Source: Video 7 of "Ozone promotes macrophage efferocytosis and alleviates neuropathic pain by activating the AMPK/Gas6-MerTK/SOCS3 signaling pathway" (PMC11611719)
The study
The authors treat mice with a constricted sciatic nerve, and cultured mouse bone marrow-derived macrophages (BMDMs), with medical ozone, and test how macrophages deal with apoptotic cells and whether AMPK signalling is involved.

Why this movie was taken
It is one of a live-imaging set comparing treatments. Here, as labelled, wild-type BMDMs received LPS (1 µg/ml, 6 h, an inflammatory model), the AMPK inhibitor Compound C (CC, 20 µM, 15 min pretreatment) and ozone (30 µg/ml, 4 h). Mouse neutrophils made apoptotic by UV and labelled with BCECF (green) were then added. Single panel, green over a greyscale image; BMDMs have no stated fluorescent label. A white arrow is overlaid; its target is not explained. 108 frames; frame interval, duration and scale are not given.

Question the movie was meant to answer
Under this treatment, how do macrophages and the green apoptotic neutrophils interact, and is a neutrophil taken up or not?

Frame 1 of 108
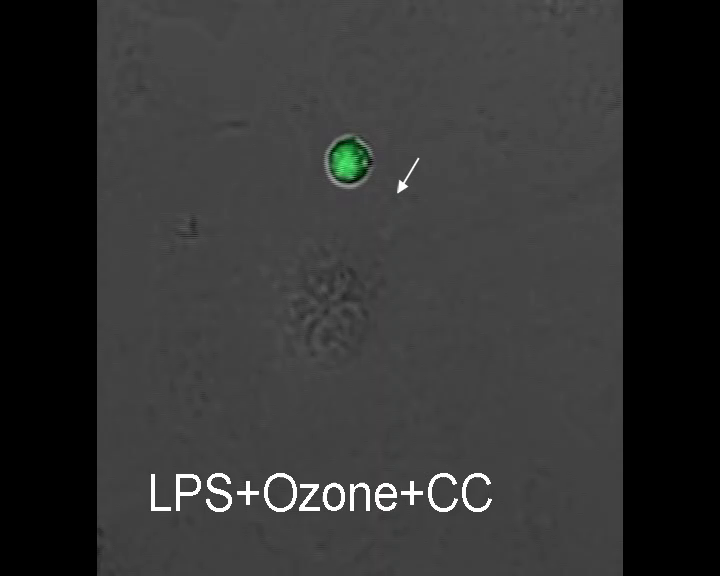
The system is efferocytosis, the clearance of a dying cell by a macrophage. Normally an apoptotic neutrophil exposes phosphatidylserine, which macrophages sense directly through receptors such as TIM-4 or indirectly through MerTK and its bridging proteins (PMC7408610). Rac-driven actin then wraps membrane around the corpse until it closes into a phagosome that acidifies. In other studies, inflammatory stimuli such as LPS often blunt this, while AMPK activity supports it, for instance by raising surface MerTK in BMDMs (PMC5495389). Here ozone is given to LPS-treated macrophages with Compound C blocking AMPK, so the test is whether uptake still happens; Compound C also acts independently of AMPK (PMC3454318), so one movie cannot pin the result on AMPK.

At the start, the neutrophil is free. It is compact and round, and its BCECF signal fills the cell, so its membrane still holds the dye, as expected before secondary necrosis. Because BCECF dims in acid, later loss of signal could mean phagosome acidification, but also leakage or bleaching.

The probable macrophage is the faint, granular body about two neutrophil diameters away, spread so thin that its edges barely show. No contact or phagocytic cup is visible, though a thin lamella could escape detection. The arrow points at nearly featureless space beside the neutrophil, possibly such an edge.

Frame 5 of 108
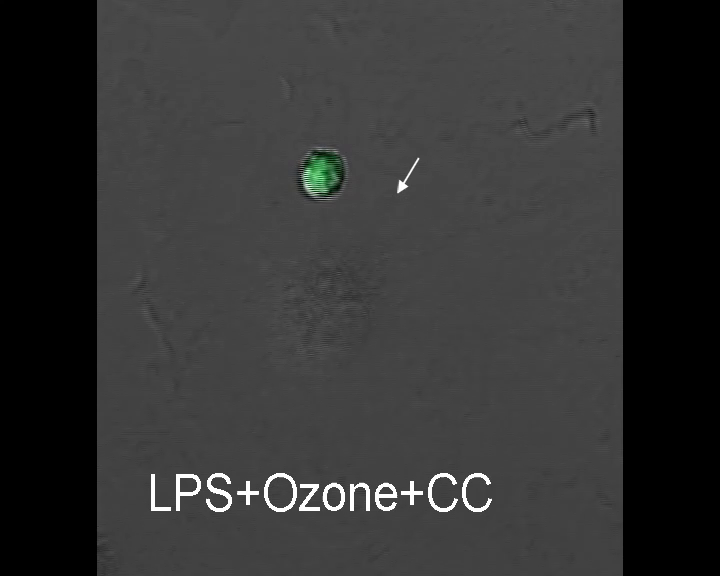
The macrophage is probably remodelling its edge actively while the neutrophil stays uningested. Short, curved ridges appear, bend and vanish on both sides of the granular body and above the neutrophil. They look like membrane ruffles, which in macrophages are typically pushed up by Rac-driven actin polymerisation. If they belong to this one cell, the granular body is only its thick centre, and its thin sheet extends much farther than I first suggested. The neutrophil I called free may therefore already lie over that sheet, though actual contact cannot be confirmed. Ruffling would mean that LPS, ozone and Compound C have not shut down actin dynamics in general.

The neutrophil slips toward the cell centre, then sideways by about half its diameter. That suggests it is not firmly held, but drift and pulling by the macrophage surface look alike here. It stays round and BCECF-filled, with no cup around it. The macrophage centre loses its texture as the neutrophil's rim changes, so this is probably a focus shift, not a cell response.

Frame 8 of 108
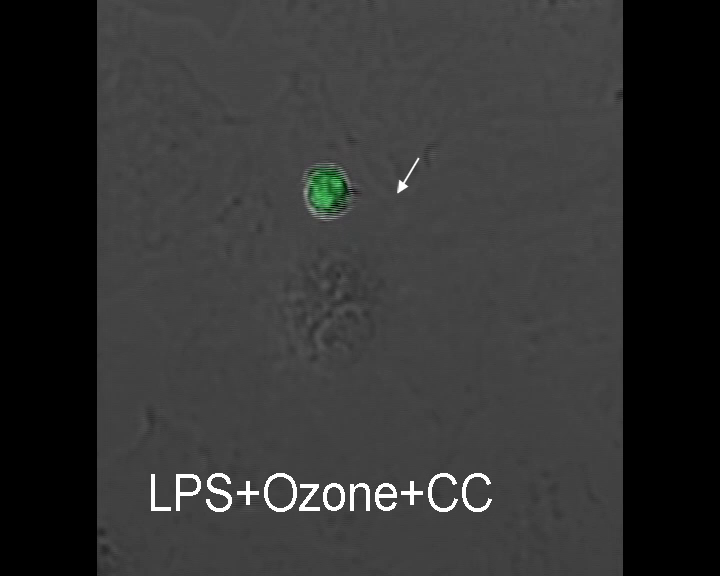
The macrophage has still not begun to engulf the neutrophil, though the gap narrows slightly. The corpse wobbles sideways and ends about a third of its diameter closer to the granular centre, which stays in place. Loose tethering to a moving lamella could do this, but so could drift, and no cup or membrane collar is visible around it.

The ruffles turn over quickly: the long ridge on one flank is gone within a frame, the opposite one shrinks, and small new marks appear near the neutrophil. A faint, angular outline beyond the neutrophil may be the edge of the spread sheet, which would place the corpse above it.

The neutrophil's BCECF dims and then recovers, so this is not lasting acidification or dye leakage; focus probably changed. The macrophage centre's texture also returns, including a curved border that could be nucleus or vacuole, supporting the earlier focus explanation. A tiny spike on the neutrophil's side could be a bleb or a tether, but it is seen only now.

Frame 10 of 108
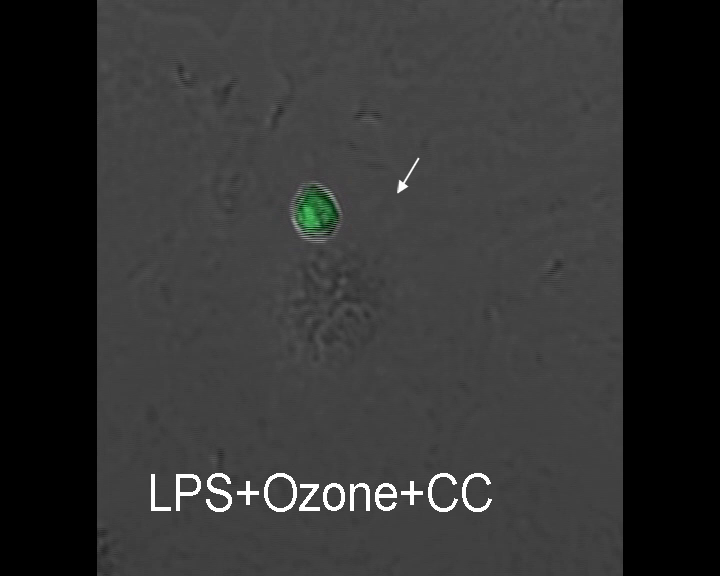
The macrophage may now be carrying the corpse inward: the neutrophil moves about half its diameter toward the granular centre, mostly in the last step, and nearly reaches its margin, while the centre stays put. In other spreading cells, particles bound to the upper surface ride rearward actin flow like this. Drift remains possible, since the neutrophil has wandered before and also shifts slightly sideways.

The neutrophil changes from round to pear-shaped, tapering away from the macrophage centre. A tether stretching it from behind, a bleb, or simple rolling could each explain this. The earlier spike is gone, so it was no lasting attachment. BCECF is retained but uneven, and no cup is visible.

Ruffles near the neutrophil fade while others stand farther out, with more on the flank and on the opposite side. Their scatter around the granular body strengthens the idea of one broad macrophage sheet beneath the corpse, so the approach is probably across that sheet and is not yet uptake.

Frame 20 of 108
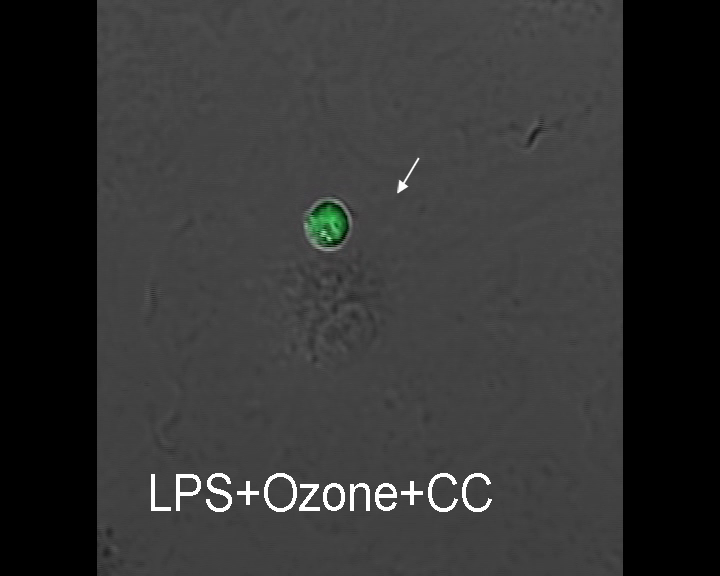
The macrophage is probably still drawing the corpse toward its centre, but has not visibly begun to engulf it. The neutrophil moves by about a third of its diameter, first staying put, then advancing and slowing, until it sits almost at the granular margin. The approach is now more consistent than the earlier wandering, which favours attachment to an inward-flowing surface over free drift without proving it.

Ruffling continues far out around the sheet while the area near the corpse quiets. A long flank ridge appears, seems to shift inward, and fades, as ruffles carried by rearward actin flow do in other cells. Actin is thus active, but no cup gathers at the neutrophil.

The neutrophil rounds up slowly: it keeps a blunt point on its trailing side until about frame 14, shows small corners on its flanks at frames 16 and 18, and is nearly round by frame 19. A bleb being drawn back in or a slackening tether could do this, and neither is resolved. Bright specks gather on its macrophage-facing side, perhaps refractile granules or vacuoles turned into view by rolling. BCECF remains strong, giving no sign of acidification or leakage.

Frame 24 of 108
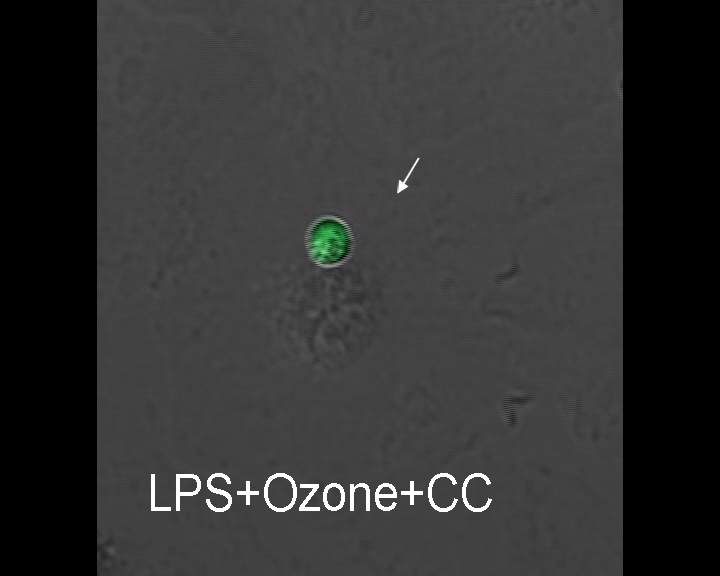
The macrophage appears to have brought the corpse to the edge of its thick centre, but has not visibly engulfed it. The neutrophil creeps for two steps, then speeds up, covering about 0.4 of its diameter in total and meeting the granular margin while that centre stays nearly still. Its continued inward course strengthens the case for a corpse tethered to rearward-flowing cortex, although slow drift in the same direction is not excluded. Touching in projection also does not prove receptor binding.

Ruffles keep appearing and vanishing within a frame or so, mostly far out along one flank and none as a collar around the corpse. The macrophage is therefore still assembling protrusions, probably actin-driven, but not visibly directing them into a cup.

The neutrophil keeps a complete bright rim and its BCECF, as an intact, uningested cell would. Its bright specks fade into a mottled texture as it moves faster, which suggests rolling or a focus change rather than degradation.

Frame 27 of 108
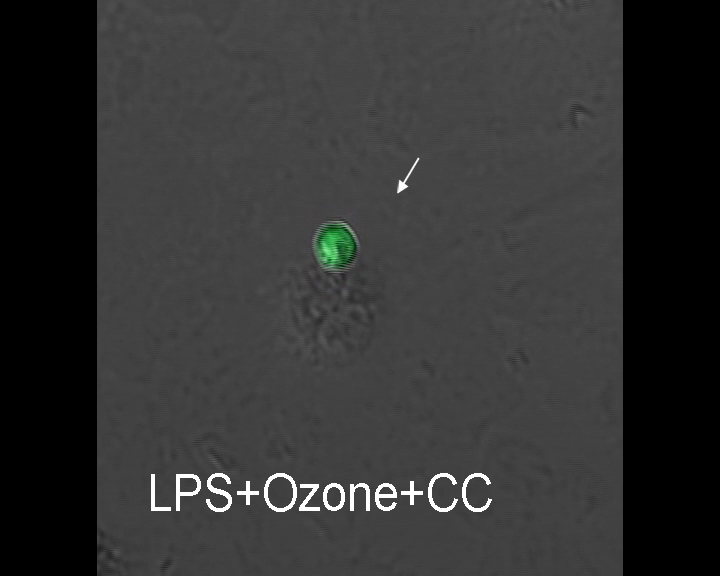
The macrophage holds the corpse at the edge of its thick centre, still without visible engulfment. The neutrophil moves only about 0.2 of its diameter, more along the margin than inward, and nearly stops by the last step, while the ring-like structure in the granular body barely moves. Slowing here fits a corpse carried on rearward-flowing cortex, which in other spread cells weakens near the thick cell body. A loosely settled corpse stopped by that bulge would look the same, and the sideways share of the movement suits it at least as well, so receptor binding remains unproven.

The macrophage keeps ruffling in shifting places: ridges on one flank are gone within a few frames, and others appear at the opposite lower side and then beyond the arrow. Protrusion therefore continues around much of the presumed sheet, but none of it gathers as a cup at the corpse.

The neutrophil stays round with a bright rim and retained BCECF. Its brighter patch is redistributed inside, probably by rolling or focus, and gives no sign of acidification.

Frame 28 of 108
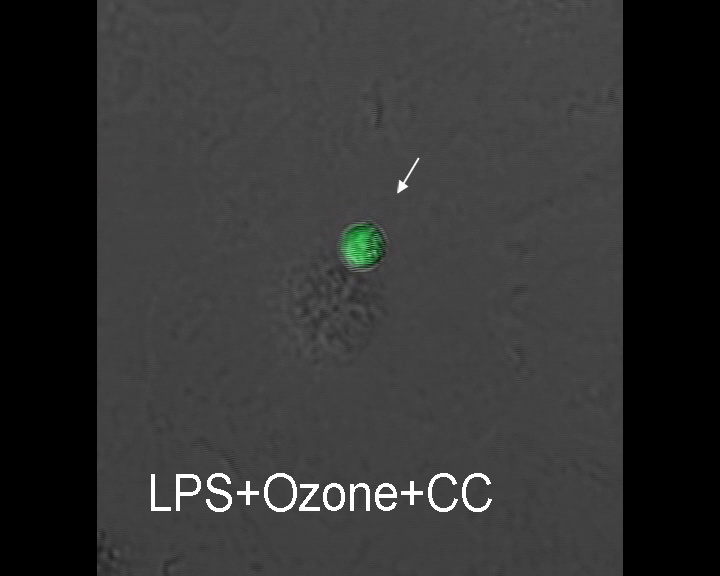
The macrophage is not holding the corpse as firmly as I suggested. In a single step the neutrophil slides about 0.6 of its diameter sideways along the edge of the granular centre, the largest jump between consecutive frames so far, while that centre stays put. A corpse tightly bound at many receptors, or seated in a cup, should not shift this freely. It is probably loosely attached, perhaps by one flexible tether, or simply resting there and nudged by medium or by the moving surface beneath. The sideways direction does not fit steady inward actin flow, so it weakens that reading of the earlier approach.

The neutrophil becomes rounder and its small bright specks reappear on the side away from the macrophage centre, which suggests it rolled as it slid. BCECF is retained, without lasting dimming.

The macrophage sheet raises a new short ruffle well beyond the corpse as the earlier ridge on the far flank flattens, so protrusion continues but still not around its target.

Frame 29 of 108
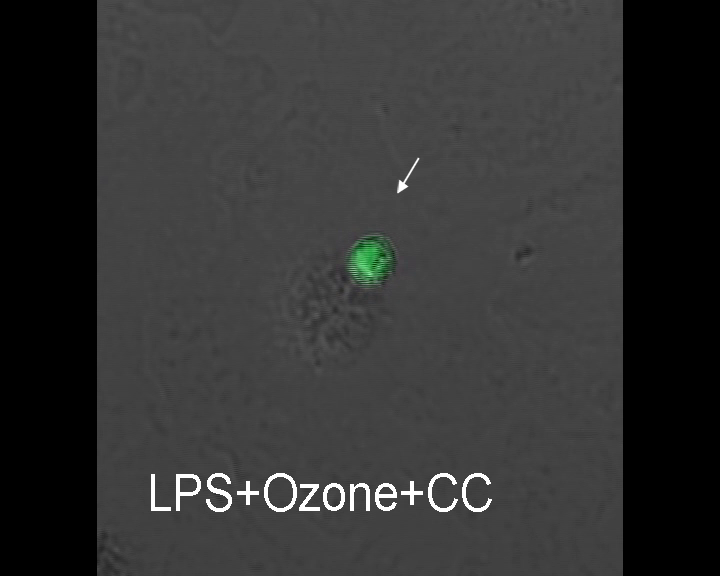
The corpse is still mobile at the macrophage's thick centre, not locked into a forming phagosome. It shifts another 0.4 or so of its diameter, part of it along the granular margin and a smaller part inward, so it now overlaps that edge slightly more while the granular centre stays put. Two large steps in a row without the corpse leaving the macrophage suit a loose tether or a corpse rolling over the cell's sloping surface. Medium flow could also move it this way, and overlap in projection does not show engulfment.

The neutrophil's BCECF is brighter on its macrophage-facing side, with a dark, mottled area opposite. Rolling or tilt probably explains this better than acidification, because its total signal is as strong as at the start. Its bright rim has faded over these two steps; burial could do this, but fading while the BCECF brightens fits a change of focus, or of the corpse's height on the macrophage.

The macrophage sheet loses most of the ruffle raised beyond the corpse and forms a compact one far out on the flank, so protrusion still turns over quickly away from the target.

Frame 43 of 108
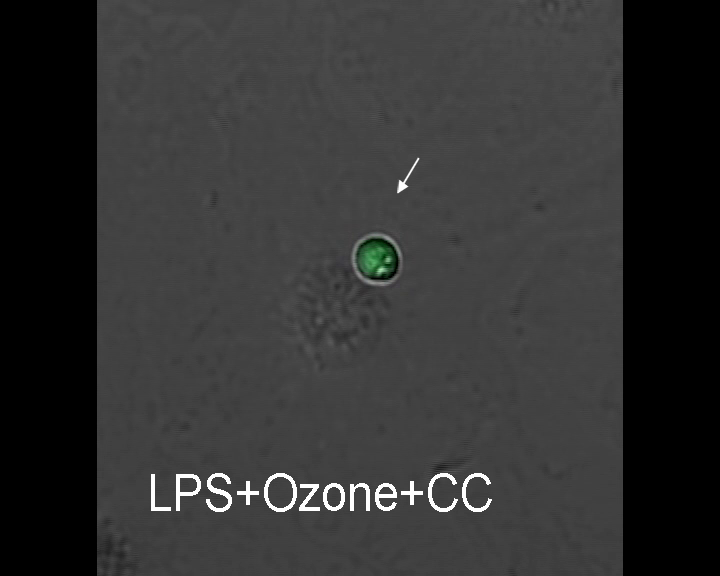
The corpse has stopped travelling and now rests at the macrophage's thick centre, still not visibly engulfed. After the two large jumps, the neutrophil shifts only about 0.15 of its diameter, slightly outward. From about frame 34 its bright specks keep nearly the same place on one side, so it has largely stopped rolling. Stronger attachment would do this, as would simple settling once disturbance ends. Its complete outer rim is probably refraction from a round cell rather than a macrophage cup.

The neutrophil's BCECF dims gradually while its outline stays intact. With no sign of enclosure, bleaching, slow leakage or the visible focus change explains this better than phagosome acidification.

Ruffles still appear and vanish within a few frames, including a long ridge beyond the arrow, but none gathers at the corpse. I assigned these to one macrophage too readily: granular bodies at the field's edges are probably neighbouring cells, whose thin sheets could produce some of them.

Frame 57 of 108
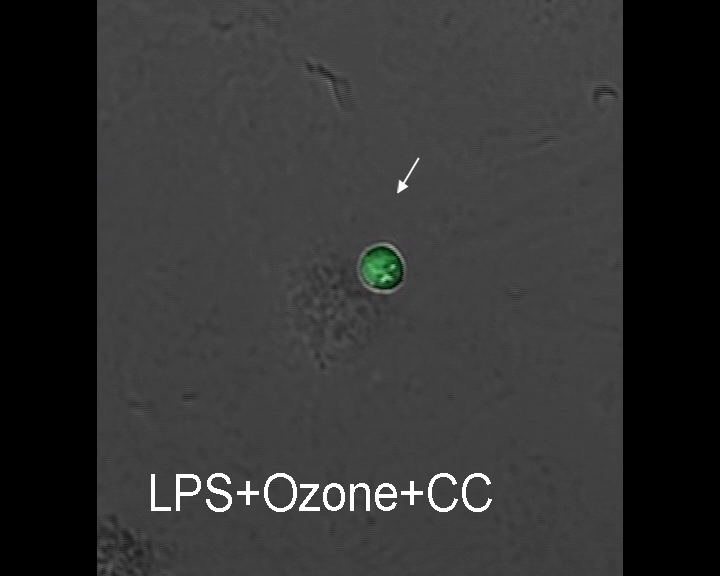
The corpse stays parked at the macrophage's thick centre, still without visible uptake. The neutrophil creeps only about 0.2 of its diameter, mostly along the granular margin, with the largest step late in the interval. Its bright specks keep the same place throughout, so it slides slightly without rolling. That fits attachment at more points than during the earlier jumps, although a settled, unbound corpse would look similar. Contact, if real, is not leading to a visible cup or burial of the rim.

The neutrophil's BCECF jumps back by about half in a single step, from frame 43 to 44, as its rim thins, so most of the earlier dimming was focus. The signal then slips again by about 15% while the rim changes little. Bleaching, slow leakage or renewed focus drift could do this; a change this mild in an exposed, intact-looking corpse gives no good evidence of acidification.

Ruffles still come and go far from the corpse, ending in a large fold beyond one flank, so general protrusion is not what is missing. The granular body at the field's lower edge comes further into view, supporting a neighbouring macrophage that may make some of these ruffles.

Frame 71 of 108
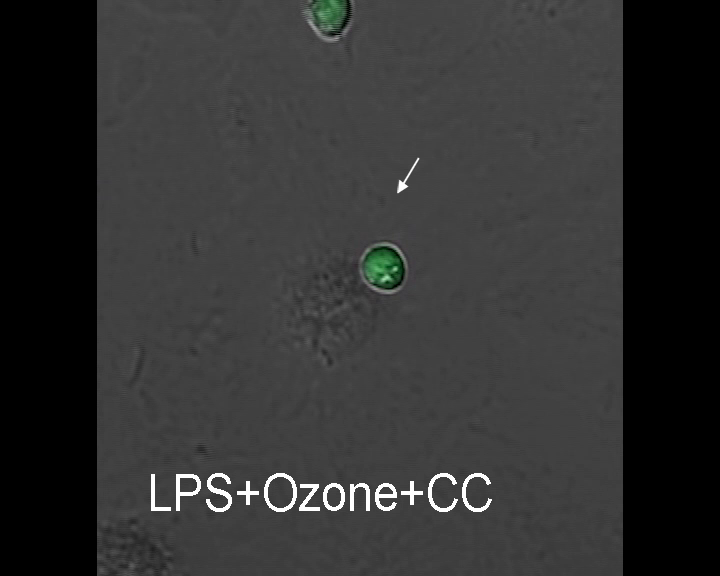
The macrophage and its corpse have reached a stalemate: the neutrophil stays at the edge of the thick centre, shifting less than a tenth of its diameter with its bright specks in the same places, and no cup or burial of its rim appears. A second BCECF-labelled neutrophil appears at the field's far edge at frame 66, slides about half its diameter sideways within a frame, then stays there with small, changing blunt projections, probably blebs. An apoptotic cell is unlikely to crawl that fast, so it probably drifted or settled in. The parked corpse does not shift with it, which modestly favours adhesion over simple resting, though any flow could be local. Binding without internalisation is thus plausible, and in other BMDM work uptake can fail while binding persists (PMC9789999), but it is not proven here.

The parked corpse's BCECF falls gently by another 14% or so, yet it stays brighter than the newcomer's visible part, which is about a quarter weaker. Corpses differ in dye load, so this comparison says little about pH, but the parked one shows no sharp acidification.

The large fold flattens within two frames, and short-lived ruffles follow far out on both sides, so protrusion continues away from the corpse. The neighbouring macrophage's granular body spreads or creeps slightly further into view.

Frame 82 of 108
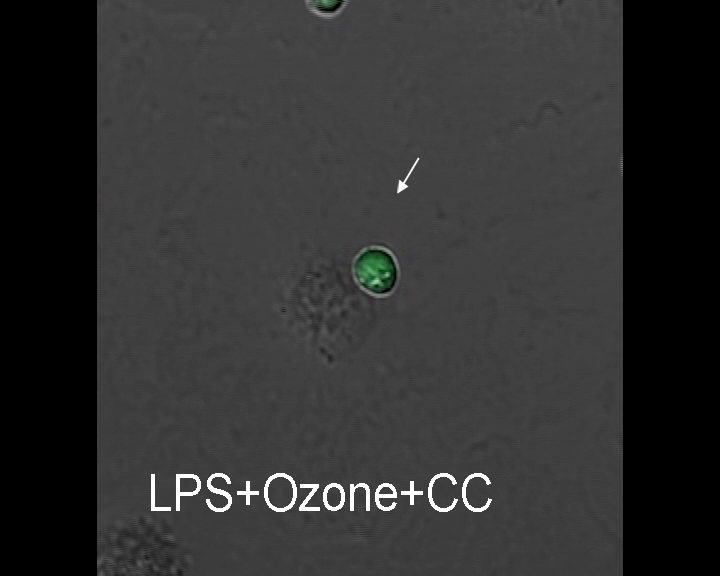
The macrophage has still not visibly engulfed its corpse, but "stalemate" was slightly too strong: the neutrophil creeps about 0.2 of its diameter, mostly toward the granular centre, which stays put. It moves in small steps with its bright specks in nearly the same places, so it slides without rolling, as a corpse attached to slowly moving cortex could. Meanwhile the second neutrophil backs away in a different direction, steadily from about frame 74, by roughly 0.6 of its diameter, and is only just in view at the end; no shared drift carries both. This modestly favours local movement of the macrophage surface, although uneven medium flow remains possible. The newcomer forms short points on its trailing side at frames 73 and 77-78, perhaps blebs or stretched attachments.

The parked corpse keeps its bright rim and most of its BCECF, with no cup or sign of acidification. The flank ridge vanishes early, and a wavy ruffle develops well beyond the arrow. Protrusion therefore continues, in this macrophage or a neighbour, without being directed around the corpse.

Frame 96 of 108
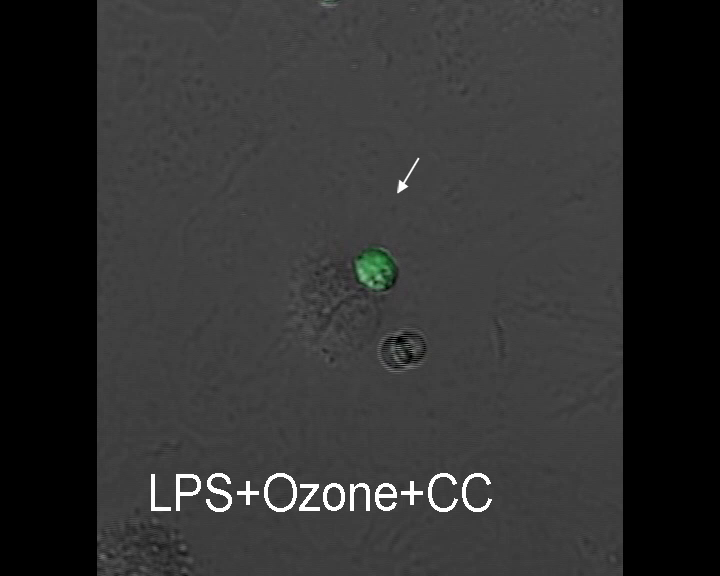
The parked corpse stays put at the macrophage's margin while a body of similar size, with almost no BCECF, enters by frame 83 and travels about six corpse diameters past it toward the thick centre. That body moves by up to a corpse diameter per frame, slows at frames 88-89, then speeds up again. It may be a dead neutrophil that has lost its dye or an unlabelled cell, drifting in medium or moving by itself; its track cannot show receptor capture, and it is only weak evidence that the corpse itself is held.

The corpse loses its bright rim in one step at frame 87. Burial under macrophage membrane could do this, but in the same step its BCECF brightens by about a tenth and the granular centre begins to sharpen into finer texture and a curved border, so focus is likelier. The rim is therefore weak evidence about uptake in either direction. BCECF then drifts down slightly, giving no sign of acidification, and no cup is visible.

The wavy ruffle beyond the arrow is gone by about frame 84; another builds beside the arrow from frame 87, breaks up as pieces shift outward, and fades by about frame 93, before a flank ridge forms. Fine lines fanning across that flank may be folds or actin bundles in a spread sheet.

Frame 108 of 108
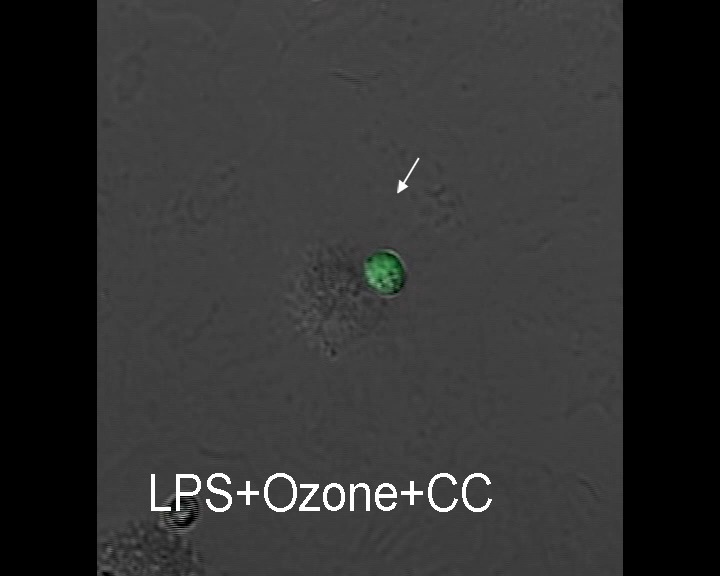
The macrophage ends the movie without visibly engulfing its corpse. The neutrophil stays put until about frame 100, then slips roughly 0.2 of its diameter, first along the granular margin and then slightly outward, still touching that margin in projection. That fits loose attachment; an inward pull into a closing phagosome should not look like this. The rim stays faint apart from a thin arc on the corpse's outer side by the last two frames, so the rim cannot show whether membrane covers it. BCECF ends about 40% below its starting level after a slow decline broken by focus steps; bleaching or slow leakage would explain that, and no abrupt loss points to acidification.

The unlabelled body passes close by the macrophage centre without stopping and travels about six corpse diameters to the margin of the neighbouring macrophage. Its fairly steady course suggests drift or self-propulsion, so calling it dead is less secure.

The flank ridge shifts slightly inward and fades, as other ruffles form beyond the arrow. Protrusion therefore continues to the end, while cup formation or firm binding appears lacking. One encounter without controls cannot assign this to AMPK inhibition.

